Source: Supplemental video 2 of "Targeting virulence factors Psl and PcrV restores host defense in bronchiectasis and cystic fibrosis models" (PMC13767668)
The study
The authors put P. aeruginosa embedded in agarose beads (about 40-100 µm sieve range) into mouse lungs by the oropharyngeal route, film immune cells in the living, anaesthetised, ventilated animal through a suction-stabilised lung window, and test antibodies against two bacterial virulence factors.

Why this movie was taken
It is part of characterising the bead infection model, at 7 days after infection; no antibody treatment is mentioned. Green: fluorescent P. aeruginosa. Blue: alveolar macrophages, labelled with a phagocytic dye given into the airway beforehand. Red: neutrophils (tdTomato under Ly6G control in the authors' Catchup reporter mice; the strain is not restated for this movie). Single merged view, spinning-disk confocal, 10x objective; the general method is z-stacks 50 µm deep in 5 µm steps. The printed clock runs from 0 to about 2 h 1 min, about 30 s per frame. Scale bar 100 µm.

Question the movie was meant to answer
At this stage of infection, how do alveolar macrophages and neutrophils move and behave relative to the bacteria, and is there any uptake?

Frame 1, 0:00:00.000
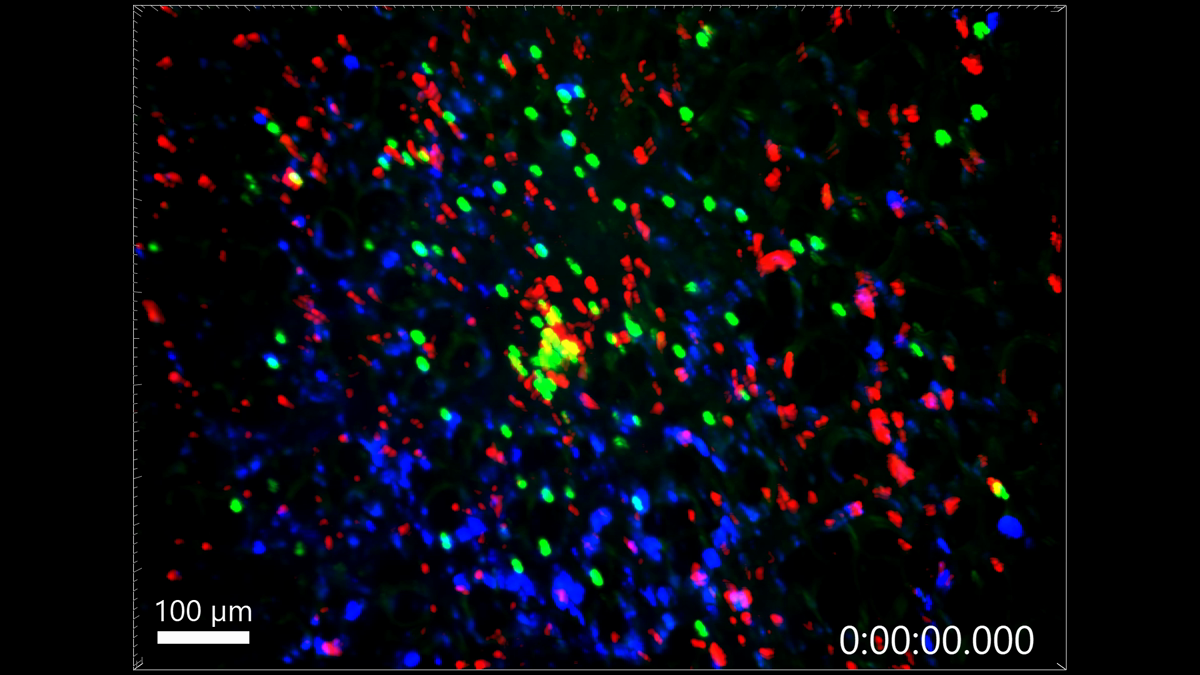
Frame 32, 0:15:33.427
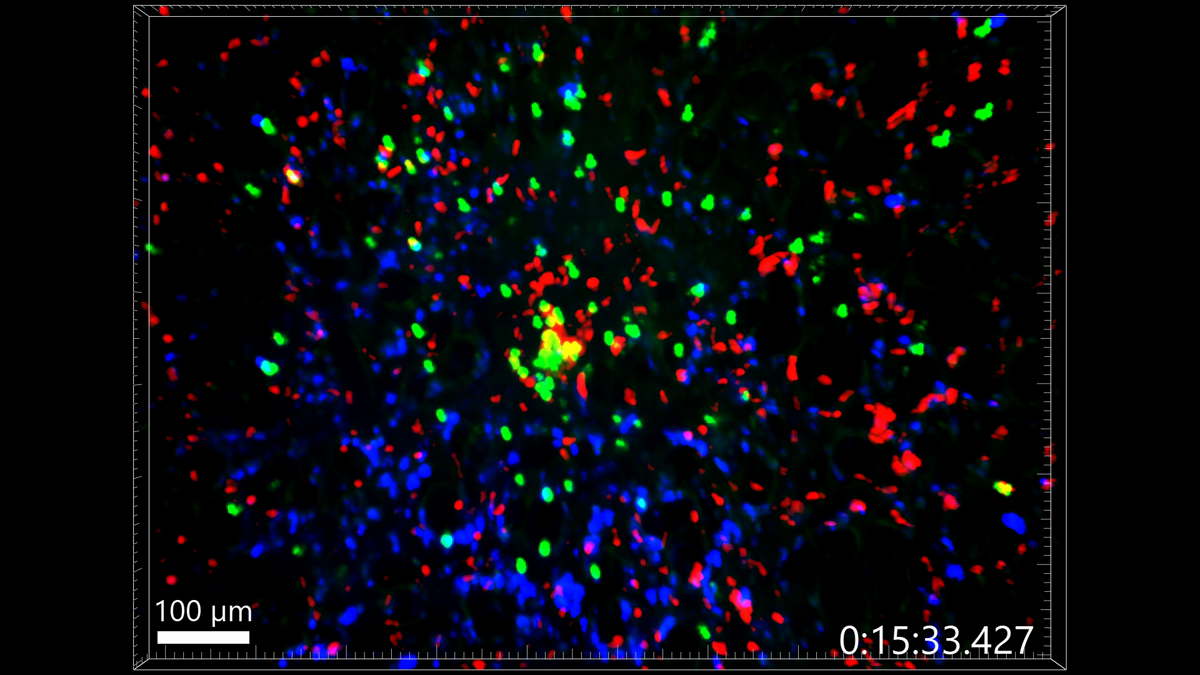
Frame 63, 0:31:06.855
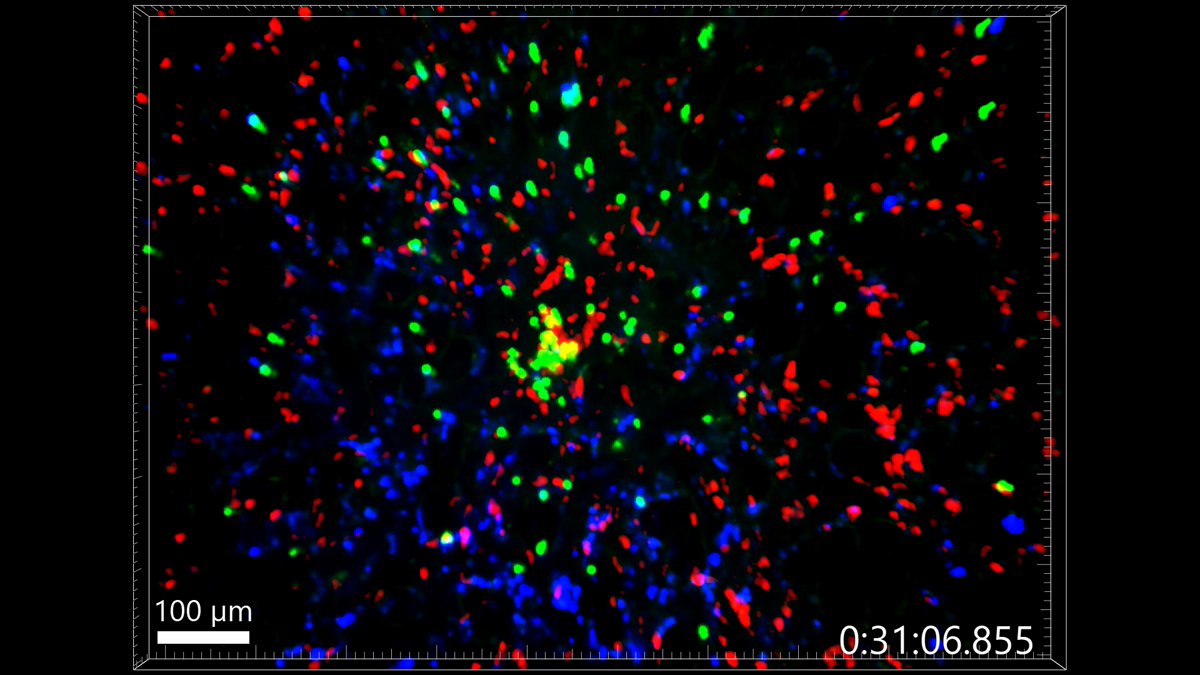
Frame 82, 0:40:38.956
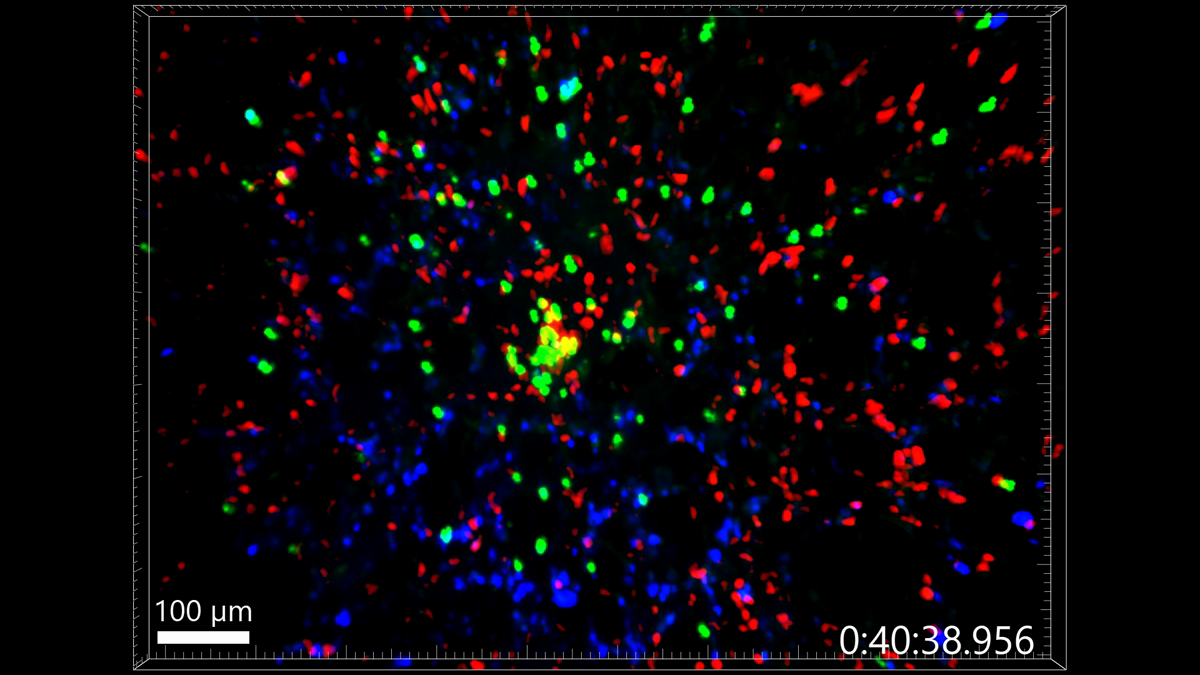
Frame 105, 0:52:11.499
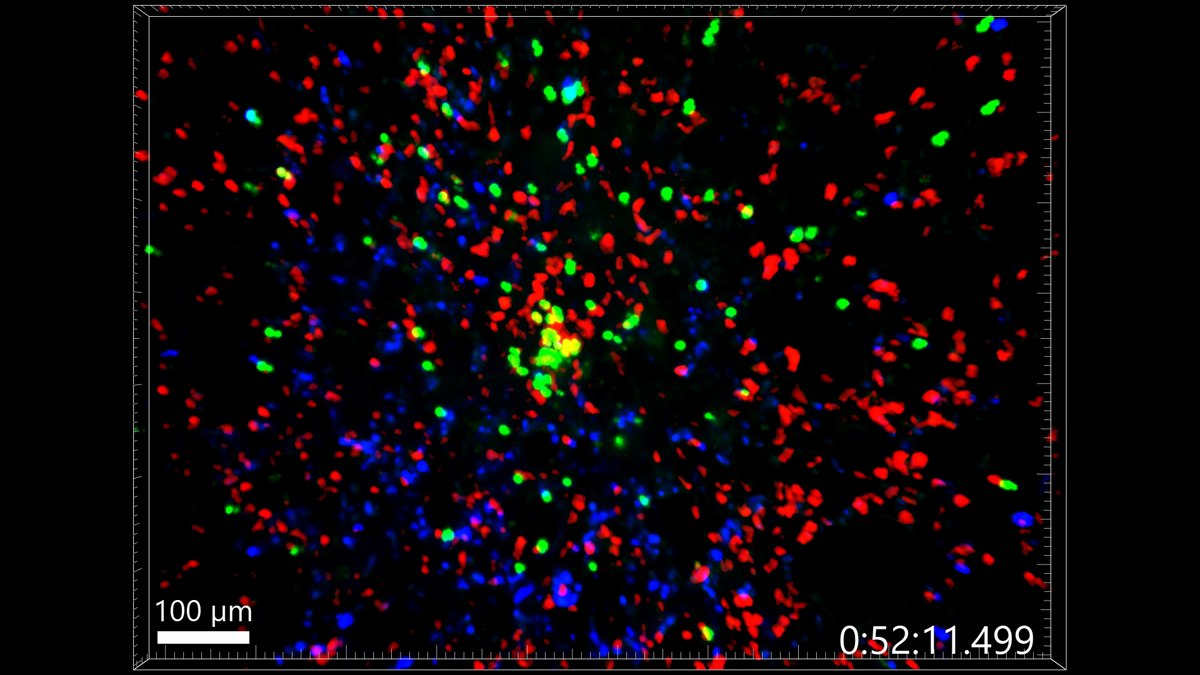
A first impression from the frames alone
A small subset of neutrophil-reporter objects stays fixed for two hours, at first together with macrophage dye. Seen: while nearly all neutrophils around them change position within minutes, at least two compact tdTomato-positive objects are found at the same place, relative to bacterial landmarks, in almost every sampled frame. Both show overlapping macrophage dye early, and this becomes less evident as the dye dims. Known: alveolar macrophages are largely sessile, and macrophages clear dying neutrophils. Inference: these may be neutrophils engulfed by macrophages, arrested or dead neutrophils, or neutrophils locked onto a macrophage. If so, the movie may record efferocytosis rather than bacterial uptake, and neutrophil motility averages mix two populations. The notes describe steady neutrophil signal only inside the main mass and at outlying bacteria.

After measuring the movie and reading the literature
Some neutrophils outside lung vessels stay put
In one field of a mouse lung infected for a week, a small minority of neutrophil-reporter cells hold their place for up to two hours, and a companion movie of the same field shows that those still findable are mostly not reached by an antibody injected into the blood, which suggests they lie outside the vessels.

What is untested comes first: there is one day-7 field from one animal, in projection, with no vessel marker, death dye or reporter-negative control. Why these cells stay, and whether they are alive, dead or engulfed, cannot be told.

What is seen is solid. Both named cells, one on the rim of the lower air space and one beside the main mass, are there in 242 of 242 frames, wandering about 2 px around a registered position, with unbroken kymographs. They belong to a wider set of 22 long tracks among 259-538 red peaks per frame. Persistence falls gradually, from 0.30 above chance at five minutes to 0.11 at an hour, so this is a tail of long dwellers, not a proven separate class.

Macrophage dye is enriched at them, 8 of 22 against 15% of short tracks, but 14 of 22 have no clear dye, and the fading overlap is the field's general dye loss. At the second cell the dye sits consistently to one side. Engulfment fits some cells; a neighbour, or overlap in depth, fits as well.

The useful new clue is the paper's Video S12, which is the same field. There, antibody injected into the blood marks neutrophils in vessels. Of 28 long tracks reaching the end of the first movie, 15 could be re-found away from bacterial green: 13 are label-low, 2 intermediate, none high, against 36% low and 31% high overall. In reverse, 44 of 118 label-low cells hold their place for 14 minutes, against 13 of 116 intermediate and 13 of 77 labelled; the difference remains among bright cells. I infer that the re-found fixed cells are mainly outside the lumen.

Several results limit this. Thirteen of 28 tracks were not counted; two seldom-seen sites read the wrong way. Most label-low cells move off too, and some labelled ones stay. Poor perfusion or lost Ly6G would also leave a cell unlabelled. Shape does not show life. The 72-hour and planktonic movies show little persistence; the 24-hour movie shows some, but its bead cluster confounds it.

The source paper reports that most day-7 neutrophils are vascular; the passages read do not link location to dwell or mention fixed neutrophils. A kidney-injury study finds slow and arrested neutrophils inside lung capillaries, so arrest alone is no marker of leaving the vessel. What is left as new is modest: in this field, long dwell goes with being unlabelled from the blood.

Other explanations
1. Neutrophils engulfed by alveolar macrophages (efferocytosis). For: dye enriched at static objects (8/22); antibody would not reach them; strong early dye at (697,575), (587,546), (561,593); all 4 dye-positive cells re-found in S12 are not label-high (0.19, 0.19, 0.29, 0.31). Against: 14/22 lack clear dye; at B the blue centroid stays 6.3 px to one side with about half the red area overlapped, at A 34%. Projection cannot decide; unlabelled recruited macrophages not excluded. About 0.25 overall, 0.4 for dye-positive cells.
2. Live neutrophils held beside a macrophage. For: side-by-side geometry; one cell at (639,223) holds for about 200 frames and then is gone while the dye stays (n=1, in dense traffic, departure not proven). Against: most static cells have no dye-bearing neighbour. About 0.25.
3. Dead or dying neutrophils in tissue. Fits; aspect SD of 0.08-0.14 is no greater than in static green objects (0.06-0.15), so no sign of life was shown in S2. About 0.25.
4. Neutrophils arrested in unperfused capillaries, hence unlabelled. Not testable without a vessel marker. PMC12077900 documents intravascular arrest. About 0.15.
5. Relay of cells at a favoured site. Excluded in practice for B, less so for A; likely at wide clusters (899,463) and (876,413). Below 0.1 for A and B.
6. Autofluorescence, dye bleed, drift. Blue-free static cells and blue falling without red argue against. About 0.1.
Probabilities of 1-3 concern cell state and overlap with the location claim.

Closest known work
Nearest: PMC13767668 (source, opened): same field and same vascular label; gives location only. Left as new: pairing dwell time with label, in one field. PMC12077900 (opened, keyword passages): lung intravital imaging with i.v. anti-Ly6G location (by flow cytometry), neutrophils crawling or arrested inside capillaries after kidney injury, and extravasating in direct lung injury; same method and slow neutrophils, but arrest there is intravascular, which runs counter to a simple rule that fixed means outside. PMC12594175 (opened, keyword): macrophages direct neutrophil recruitment to particle hotspots; no fixed subset in the passages returned. PMC13419584 (opened, keyword): nothing relevant returned. PMC8754102 (not opened, search abstract only): macrophages clear apoptotic neutrophils in alveoli.

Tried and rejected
A separate zero-displacement class: not shown, the decay is gradual. Efferocytosis as the general cause: 14/22 without clear dye. Shape as a life/death test: does not discriminate from static green objects. The first S12 test dropped objects with green above 0.9 of red, which could hide labelled cells; repeated without that filter, result unchanged. It also re-found only 15 of 28, with two seldom-seen sites reading the wrong way. Two of the 15 sites, (929,392) and (693,505), were barely or not detected before labelling, so may be a different or dimmer cell, and a third, (311,335), in 0.53 of frames. S2-end to S12-start red correlation rises from 0.33 to 0.46: S12 probably follows S2, gap unknown. S11 and S1 show little persistence, though scale and threshold differ; S10 shows some, confounded by its bead cluster. First registration script failed on memory and was rerun. Scale-bar text in raw tracks was filtered.

